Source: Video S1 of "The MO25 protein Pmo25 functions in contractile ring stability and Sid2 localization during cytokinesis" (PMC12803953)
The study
The authors use temperature-sensitive and deletion mutants of pmo25 in Schizosaccharomyces pombe, with live fluorescence imaging, genetics and binding assays, to ask what Pmo25 does during cell division.

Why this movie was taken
It compares two temperature-sensitive mutants side by side, orb6-25 (left) and pmo25-2 (right), as labelled. orb6-25 is a cell polarity mutant, used to take account of the round cell shape that loss of polarity gives. Cells were grown at 25°C for about 36 h, shifted to 36°C for 8 h, then imaged at 36°C. Green is mYFP-Cdc15, an F-BAR protein marking the contractile ring. Red is CFP-Atb2 (alpha-tubulin, microtubules); the left strain also carries CFP-Myo2 (myosin-II heavy chain), shown in red too. Each frame is a maximum projection of 17 planes 0.5 µm apart, one every 2 min, for about 2 h. No wild-type panel, clock or scale bar is visible in the frames seen.

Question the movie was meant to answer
How do the Cdc15-labelled structures behave over time in each mutant, and do the two mutants differ?

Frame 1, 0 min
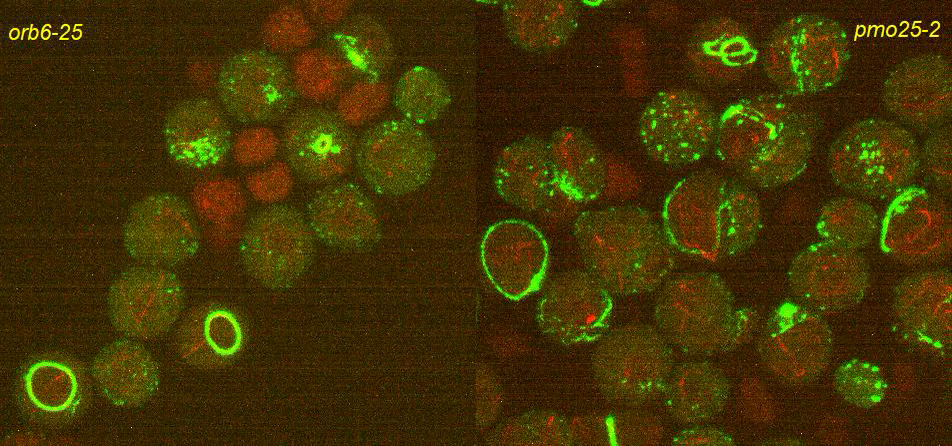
Fission yeast divides by building an actomyosin ring at the cell equator. The F-BAR protein Cdc15 helps tie that ring to the plasma membrane, and the ring normally condenses, matures, then constricts as septum wall grows in behind it, guided by the septation initiation network (SIN). In other work, Pmo25 binds Nak1 and is needed for Nak1 and Orb6 activity in the MOR polarity pathway, so losing either protein makes rod-shaped cells round (PMC3224761). Comparing the two mutants therefore asks whether pmo25-2 has ring defects beyond those caused by roundness.

After 8 h at 36°C, both populations are round, as expected from lost polarity. In orb6-25, two cells hold large, smooth, closed Cdc15 rings; tubulin-channel signal also follows these rings, as expected if Myo2 is there too. A third ring is very small with puncta around it, probably late in constriction, while other cells carry cortical patches or a band seen side-on. In pmo25-2, one large ring is closed but unevenly thick, while other cells hold open arcs, tangled loops, a ragged bar, clumps or scattered spots. Tubulin appears as faint interphase-like filaments in many cells, plus one compact bright body, possibly a short spindle. A single time point cannot separate rings still assembling from rings that are failing or coming apart.

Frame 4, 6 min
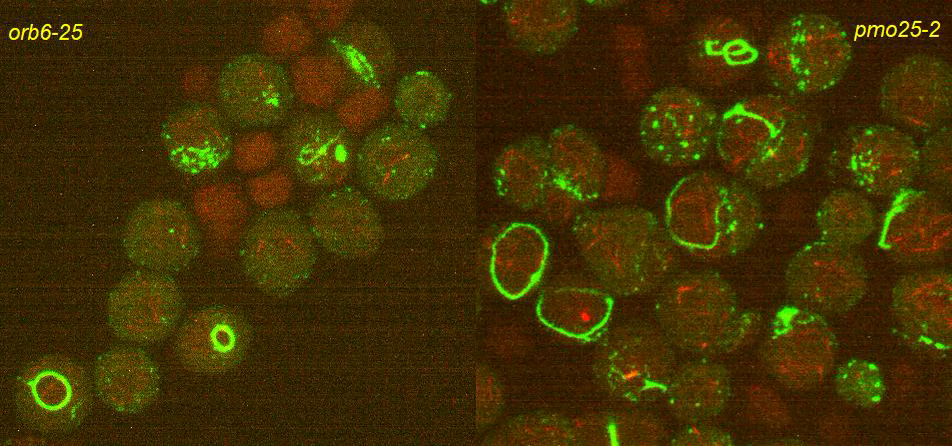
Contractile rings in orb6-25 are constricting, so losing polarity and becoming round does not by itself block this step. Over 6 min, one closed ring loses about 40% of its diameter and the other about a quarter, both staying smooth. The smallest ring collapses to a spot by 2 min, consistent with closure. Cdc15 then appears there as strands and a loop, beside a brightening clump, perhaps ring material dispersing or reorganising.

In pmo25-2, cells can still assemble rings. The cell with the compact tubulin body gathers its arcs and puncta into a thin, apparently closed ring around that body, which fits a spindle seen end-on. A neighbour forms a short, bright tubulin bar, probably a mitotic spindle, as Cdc15 gathers into a strand beside it. So some disordered structures in the first frame were rings being built. The large closed ring evens out but narrows only slightly, while the tangled loops and clumps persist. Slower constriction is possible, but these rings may simply be younger and still maturing.

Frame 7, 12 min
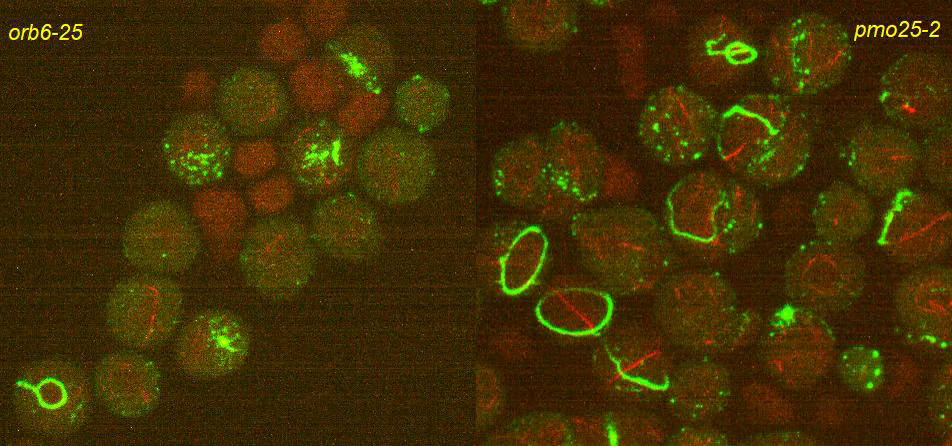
Constriction runs through to closure in orb6-25. One ring shrinks to a spot by 10 min, and Cdc15 then spreads around it as strands and puncta, as expected when ring proteins leave a finished division site. The second ring keeps narrowing, although a strand trails from one side, so some ring material is not drawn in smoothly. The clump and loop noted earlier in a third cell break into patches.

In pmo25-2, the compact tubulin body becomes a bar and then a line nearly spanning the cell. This supports an end-on spindle, now tilted and elongating in anaphase, while the thin ring around it becomes smoother without clearly shrinking. That ring is therefore young, and its lack of constriction is not yet a defect. The neighbour's spindle also lengthens as its Cdc15 strand extends into an open arc.

The older large ring may be losing its hold on one side. It opens a gap at 8 min and looks rejoined by 12 min, but the limb on the broken side has moved inward across the cell while the opposite limb has moved much less, and its length has hardly fallen. One-sided detachment or closure would do this, and tilt could add to it. Tangled loops and clumps persist in cells without an obvious spindle, which are better candidates for failed ring organisation.

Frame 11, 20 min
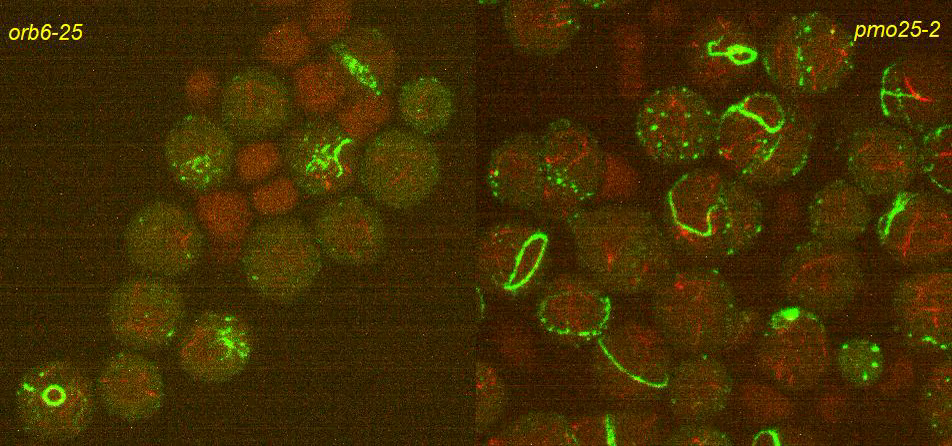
In pmo25-2, the newly built ring loses Cdc15 around the end of anaphase without constricting. As its spindle fades, the smooth ring becomes patchy by 16 min and a dim circle of puncta by 20 min, still most of its full size. The neighbour's spindle reaches full length and disappears by 20 min, and its open Cdc15 arc smooths, then dims over the same minutes. The older ring beside them keeps its peak brightness, so bleaching or focus is an unlikely cause. Whether these structures are failing or only passing through a weak stage cannot be told yet. In other work, SIN mutants assemble rings that collapse late in anaphase (PMC2213707), so weak SIN signalling is a plausible but untested explanation.

Another cell gathers puncta into crossed strands beside its spindle, so assembly still starts, but not as one ring. The older ring flattens further as its inner limb keeps sweeping toward the other, leaving Cdc15 puncta behind on the side it came from. This fits one-sided detachment or closure, with tilt still possible.

In orb6-25, the remaining ring keeps shrinking while intact, and its trailing strand comes apart from it by 20 min. No orb6-25 ring followed so far has dimmed like this, so roundness alone may not explain it.

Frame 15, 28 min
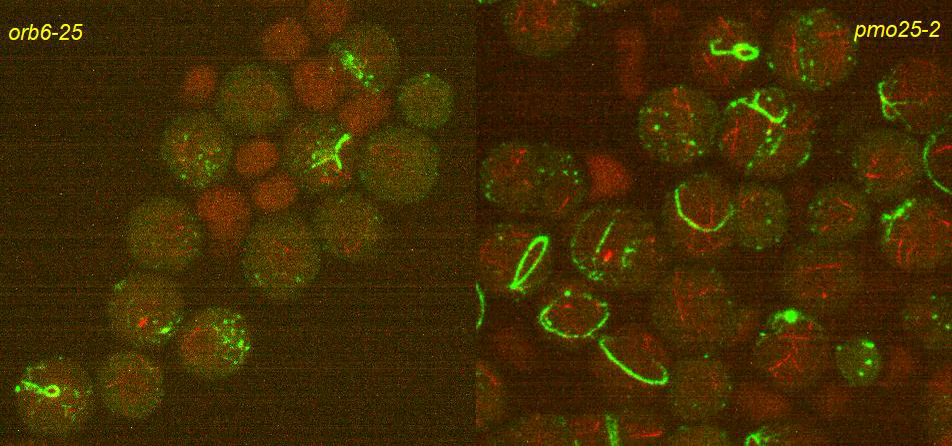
Cdc15 reloads onto the patchy pmo25-2 ring after anaphase. Ring signal is lowest at about 24 min and recovers by 28 min, when the circle is nearly continuous and still most of its full size. The neighbour's thinned arc dims and brightens in step, after its spindle has gone. A dip that reverses is not the outright ring collapse expected from a full loss of SIN function, but a late or weak SIN signal remains possible. Neither structure clearly constricts yet.

Other pmo25-2 structures are rearranging. One hooked strand relaxes into a smooth arc. The older ring keeps narrowing across its short axis with little change in length, and a small tailed loop tightens, so constriction may be slow or one-sided rather than absent. A thick Cdc15 bar at the edge of another cell frays: it was a dense band in the first minutes, and by 24–28 min it has opened into ragged strands with no spindle nearby. The crossed strands persist after their spindle disappears without forming a visible ring.

Another pmo25-2 cell probably enters mitosis, gathering Cdc15 strands around a newly bright tubulin body. An orb6-25 cell forms a similar bright spot beside a Cdc15 clump, although Myo2 could contribute there. The remaining orb6-25 ring nears closure despite its trailing strand.

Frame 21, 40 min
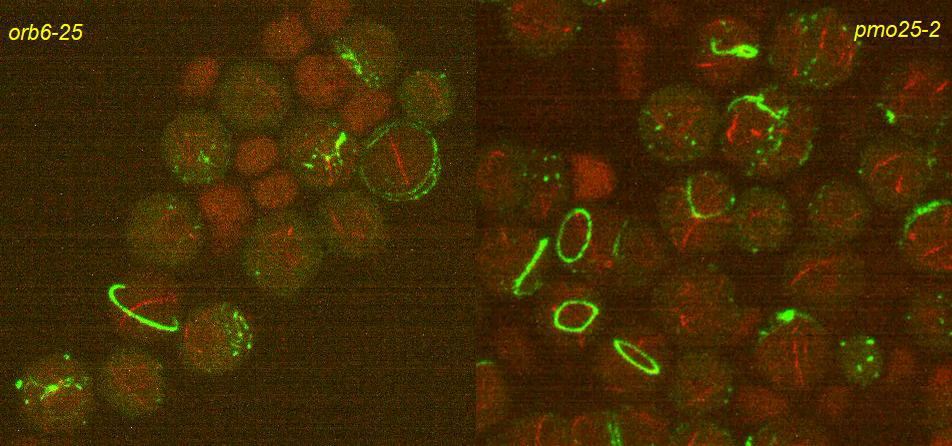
In pmo25-2, the ring that dimmed and recovered now constricts, so its patchy phase was reversible. It loses about a third of its width, mostly after 32 min. The neighbour's arc resolves into a closed ring and shortens similarly, so Pmo25 impairment at 36°C does not abolish constriction here. It may be delayed: both structures stayed near full size after their spindles disappeared, by very roughly 14 min in the first and 8 min in the second.

Another pmo25-2 cell joins Cdc15 strands into a smooth ring as its spindle elongates, although separate strands remain nearby. The older ring's two limbs meet, leaving a line about as long as it was at 28 min and only a sixth shorter than at the start, with Cdc15 puncta at one end. Its earlier narrowing was therefore mainly flattening from one side or tilt, not even constriction. Open arcs and clumps persist elsewhere.

In orb6-25, the trailing ring closes by about 34 min and breaks into patches. The cell with the clump builds a smooth ring around its spindle by 36 min, while another enters mitosis and gathers cortical Cdc15 puncta into circumferential strands.

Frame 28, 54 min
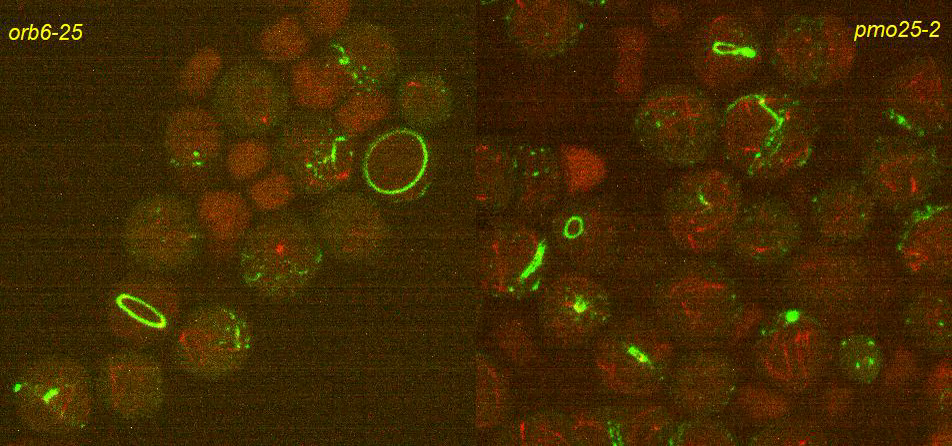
Two pmo25-2 rings now constrict to closure, so the machinery for closing a ring still works in this mutant at 36°C. The recovered ring and its neighbour shrink steadily, then collapse by 54 min into a spot ringed by puncta and a short bar. The younger ring loses its stray strands and about 60% of its diameter, so a long pause before constriction is not universal. The recovered ring, once started, narrows at about the same pace as the orb6-25 rings. The defect looks variable, and probably lies more in organising, holding together or timing rings than in generating force.

Other pmo25-2 cells fit this. A V-shaped arc shrinks to a short strand without ever forming a visible closed ring. The older flattened ring, now a line, loses nearly a third of its length as one end breaks into beads, so it frays rather than closes. The bar that had already frayed also thins further.

In orb6-25, one cell's circumferential strands join into a closed ring as its spindle disappears around 48 min, and the ring promptly starts to shrink. The bundling is incomplete: an outer strand separates along one side and stays behind as the main ring moves in. The other ring narrows by about a quarter. A third cell shows a bright tubulin body and cortical Cdc15 puncta at 54 min, probably entering mitosis.

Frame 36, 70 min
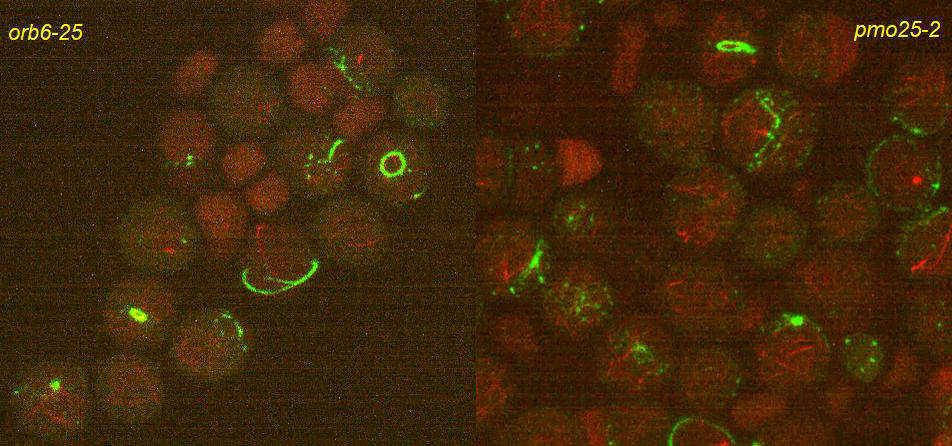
Contractile rings in orb6-25 go from spindle loss to closure without a visible pause. The ring that started shrinking as its spindle vanished has lost about 60% of its diameter at a nearly steady rate, leaving one stray strand outside it, while the second ring collapses to a small spot. In the third cell, entry into mitosis is confirmed: its tubulin body elongates into a spindle while Cdc15 puncta join within minutes into smooth arcs, apparently a tilted, off-centre ring.

In pmo25-2, the younger ring closes by about 58 min, and all three finished sites scatter into puncta, presumably releasing Cdc15. A new cell shows a bright tubulin body and faint circumferential Cdc15, so ring assembly is probably starting again.

Persistent structures behave differently: the older flattened ring shortens little more but splits into a fork at one end, one clump remains, and a tangled arc fragments into puncta. Yet some orb6-25 cells also keep strands and clumps without constricting, so disorder alone does not distinguish the mutants; how often a structure frays, stalls or pauses may be more informative.

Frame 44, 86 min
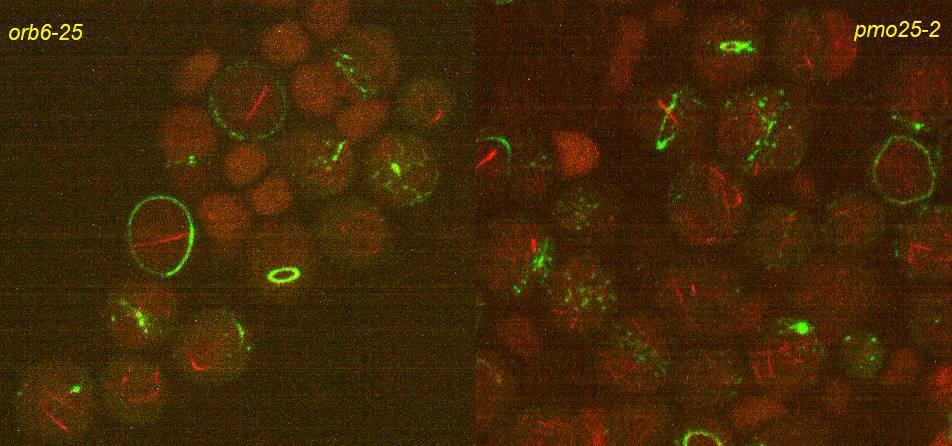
Both mutants enter mitosis again and build rings around spindles, so early assembly does not require full Orb6 or Pmo25 function here. In orb6-25, the tilted ring starts shrinking as its spindle fades and loses over half its width by 86 min; the ring beside it closes by 78 min and sheds Cdc15 as puncta. Another cell spreads Cdc15 from a cortical spot into a smooth ring in about 12 min while its spindle elongates, and a further cell has a lengthening spindle with only a faint circle of puncta.

In pmo25-2, the cell that began assembly at 70 min now has a thin, nearly continuous ring. Its spindle is no longer visible by 86 min, and the ring has narrowed only slightly, too soon to call a delay. A partly cropped ring narrows by perhaps 40%, another sign that constriction is possible. Two other cells gather Cdc15 beside new spindles, one into an irregular, open loop. The older flattened ring and one clump persist, while the tangled arc disperses further, so uneven progress after assembly remains the clearest candidate difference.

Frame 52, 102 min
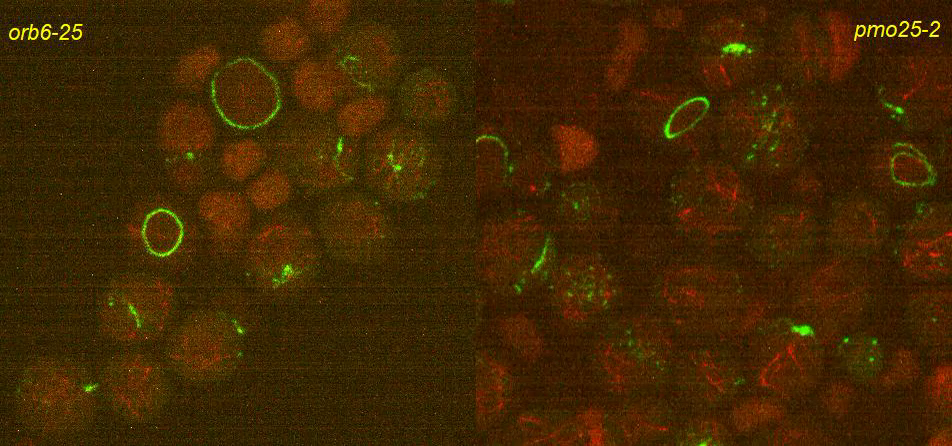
Ring maturation goes on after mitosis in both mutants, and constriction follows spindle loss. In orb6-25, the smooth ring begins shrinking as its spindle fades around 90–92 min and loses about 40% of its diameter by 102 min. The other large ring is a dim, patchy circle throughout anaphase, dims further as its spindle disappears at about 92–96 min, then loads Cdc15 and becomes more continuous while narrowing slightly. This dip and late brightening resemble the recovery at 28 min in pmo25-2, so a patchy phase at spindle loss is not in itself evidence of a Pmo25 defect, although the pmo25-2 ring had been smooth before it broke into puncta and this one had not. The small orb6-25 ring closes and scatters into puncta.

In pmo25-2, the irregular loop becomes a bright strand during anaphase, extends into an arc, then appears as a closed, smooth ring by 100 min, although rotation may help reveal it. The ring that had just lost its spindle narrows by about a third. From about 94 min it splits along one side, ending as a smaller loop with an outer strand, perhaps left behind because the strands were not bundled or anchored together. Elsewhere, an arc stays open after spindle loss and scattered Cdc15 patches persist, so outcomes remain variable.

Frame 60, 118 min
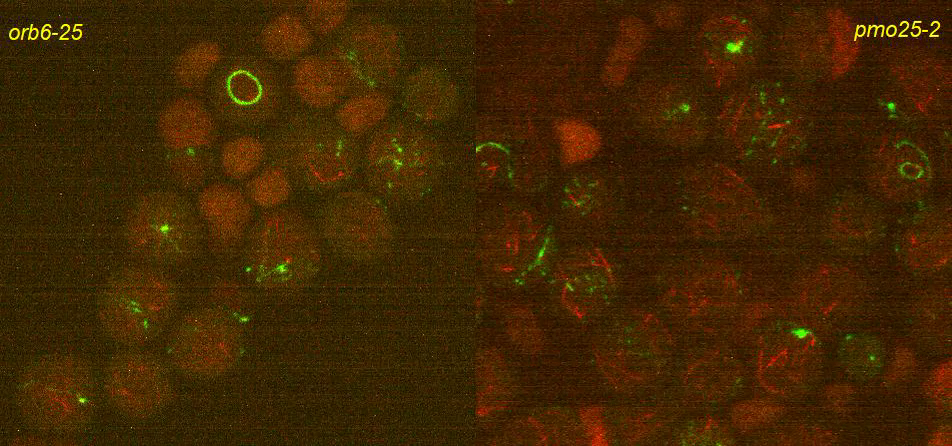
Some pmo25-2 rings constrict as readily as those in orb6-25, weakening my suggestion that pmo25-2 constriction is generally slow. The ring that became closed and smooth by 100 min loses about 60% of its long axis by 112 min, collapses by 116 min and sheds Cdc15 as puncta. The smaller orb6-25 ring shrinks by a similar fraction and closes on the same schedule; the larger stays smooth and nearly halves its diameter at a near-steady pace.

What goes wrong in pmo25-2 is more uneven. In one cell, an inner loop shrinks by about half while an outer Cdc15 strand stays behind as an open arc, supporting incomplete bundling or attachment. An orb6-25 ring also left a strand outside it, at 48–70 min, but that strand was shorter and the ring closed. A neighbouring bar compacts into a clump, while the persistent line and the open arc barely change. Beside the open arc, another pmo25-2 cell builds a short spindle at about 106–112 min with a thin cortical Cdc15 arc around it, so new assembly still begins.

Stray strands and clumps also persist in orb6-25, so disorder partly accompanies lost polarity. These few cells suggest variable ring organisation and timing in pmo25-2, with constriction itself retained; septum formation is not visible here.

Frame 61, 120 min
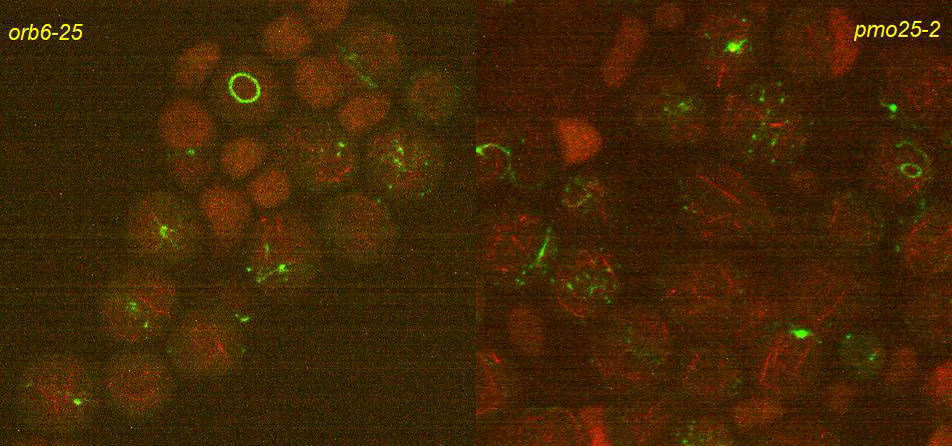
Constriction continues in both mutants in this last 2 min. The large orb6-25 ring stays smooth and closed as it loses roughly another tenth of its diameter, in line with its earlier pace. In pmo25-2, the inner loop also tightens slightly while its outer Cdc15 arc stays put, so one part of the ring material is still pulling in without the rest.

The other pmo25-2 structures hardly progress: the line and bright clumps persist. The open arc gains a bright spot at one end. The faint curve that meets its other end belongs to the neighbouring cell that recently built a spindle, and is probably that cell's young ring rather than part of the old arc. One small cell's puncta look more circular, but a single frame cannot establish reorganisation.

Over the whole movie, both mutants assemble and close rings, and both leave strands and clumps. The likeliest pmo25-2 difference is uneven organisation and timing, with more structures fraying or stalling. With so few cells, that needs timing measurements across many divisions.

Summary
Fission yeast gathers Cdc15 into an equatorial ring around the mitotic spindle, matures it, then constricts it after anaphase while septum, not visible here, normally grows in behind. Both mutants are round, as expected from lost polarity. In orb6-25, the two large rings present at 0 min close by about 10 and 34 min. A newly built ring closes up as its spindle vanishes around 48 min, leaves a short strand outside, and is closed by 78 min; another is about halved in diameter by 118 min.

In pmo25-2, one ring forms by 6–12 min, loses Cdc15 and turns patchy from 16 min, is dimmest near 24 min, recovers by about 28–30 min, and constricts mainly after 32 min, closing by 54 min. Its neighbour's open arc follows a similar course. Other rings close without a long pause, near 58 and 116 min. A large ring gaps at 8 min, flattens from one side, then frays into a line that never closes; a dense bar frays into strands by 28 min, and a clump lasts throughout. From about 94 min, one ring splits into a shrinking inner loop and an outer arc left behind. Closed rings scatter Cdc15 as puncta in both strains.

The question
The movie answers this partly. In orb6-25, all seven large rings we could follow shrank, six of them to closure (0–34 and 36–120 min), although stray strands and clumps also occurred. In pmo25-2, five rings shrank to closure or nearly so, one of them partly out of view, but about as many Cdc15 structures stayed open, frayed, or compacted without forming a closed ring (0–120 min). Once started, constriction runs at overlapping rates in the two strains. The wait after spindle loss is roughly 0–8 min in orb6-25 and 0–14 min in pmo25-2, so it also overlaps. Roundness alone therefore probably does not explain the uneven pmo25-2 behaviour, and Pmo25 likely supports ring organisation, integrity and perhaps timing more than the force of constriction. The difference is one of degree: few divisions were complete, tilt hides some lengths, pmo25-2 may retain function, and no wild type is shown.

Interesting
1. Cdc15 dimmed, then reloaded around the end of anaphase in two neighbouring pmo25-2 cells (16–28 min), while an older ring beside them kept its brightness; a patchy orb6-25 ring also dipped, then brightened (92–102 min). Rings may have a fragile stage between spindle breakdown and constriction, perhaps reflecting delayed SIN signalling, since SIN mutants lose rings late in anaphase (PMC2213707). Fairly sure of the event, unsure of the cause. Test: image Cdc15 with Sid2 and a spindle-pole marker, with SIN activity raised or lowered.

2. In pmo25-2, an inner loop tightened while an outer arc stayed (94–120 min). Ring bundles may be poorly joined, or unevenly attached to membrane or septum. An orb6-25 ring left a shorter strand outside it (46–70 min), so roundness may contribute and the pmo25-2 case may only be more severe. Fairly sure of the separation, though projection limits depth. Test: three-dimensional imaging with myosin, F-actin and the glucan synthase Bgs1.

3. Cdc15 spots or strands outlasted ring closure in both mutants, and cells showed no obvious separation; one orb6-25 cell keeps a spot at 120 min. Clearance and separation may both need this pathway. Low confidence, since en-face division planes could hide septa. Test: septum staining, plus wild-type cells rounded by other means.

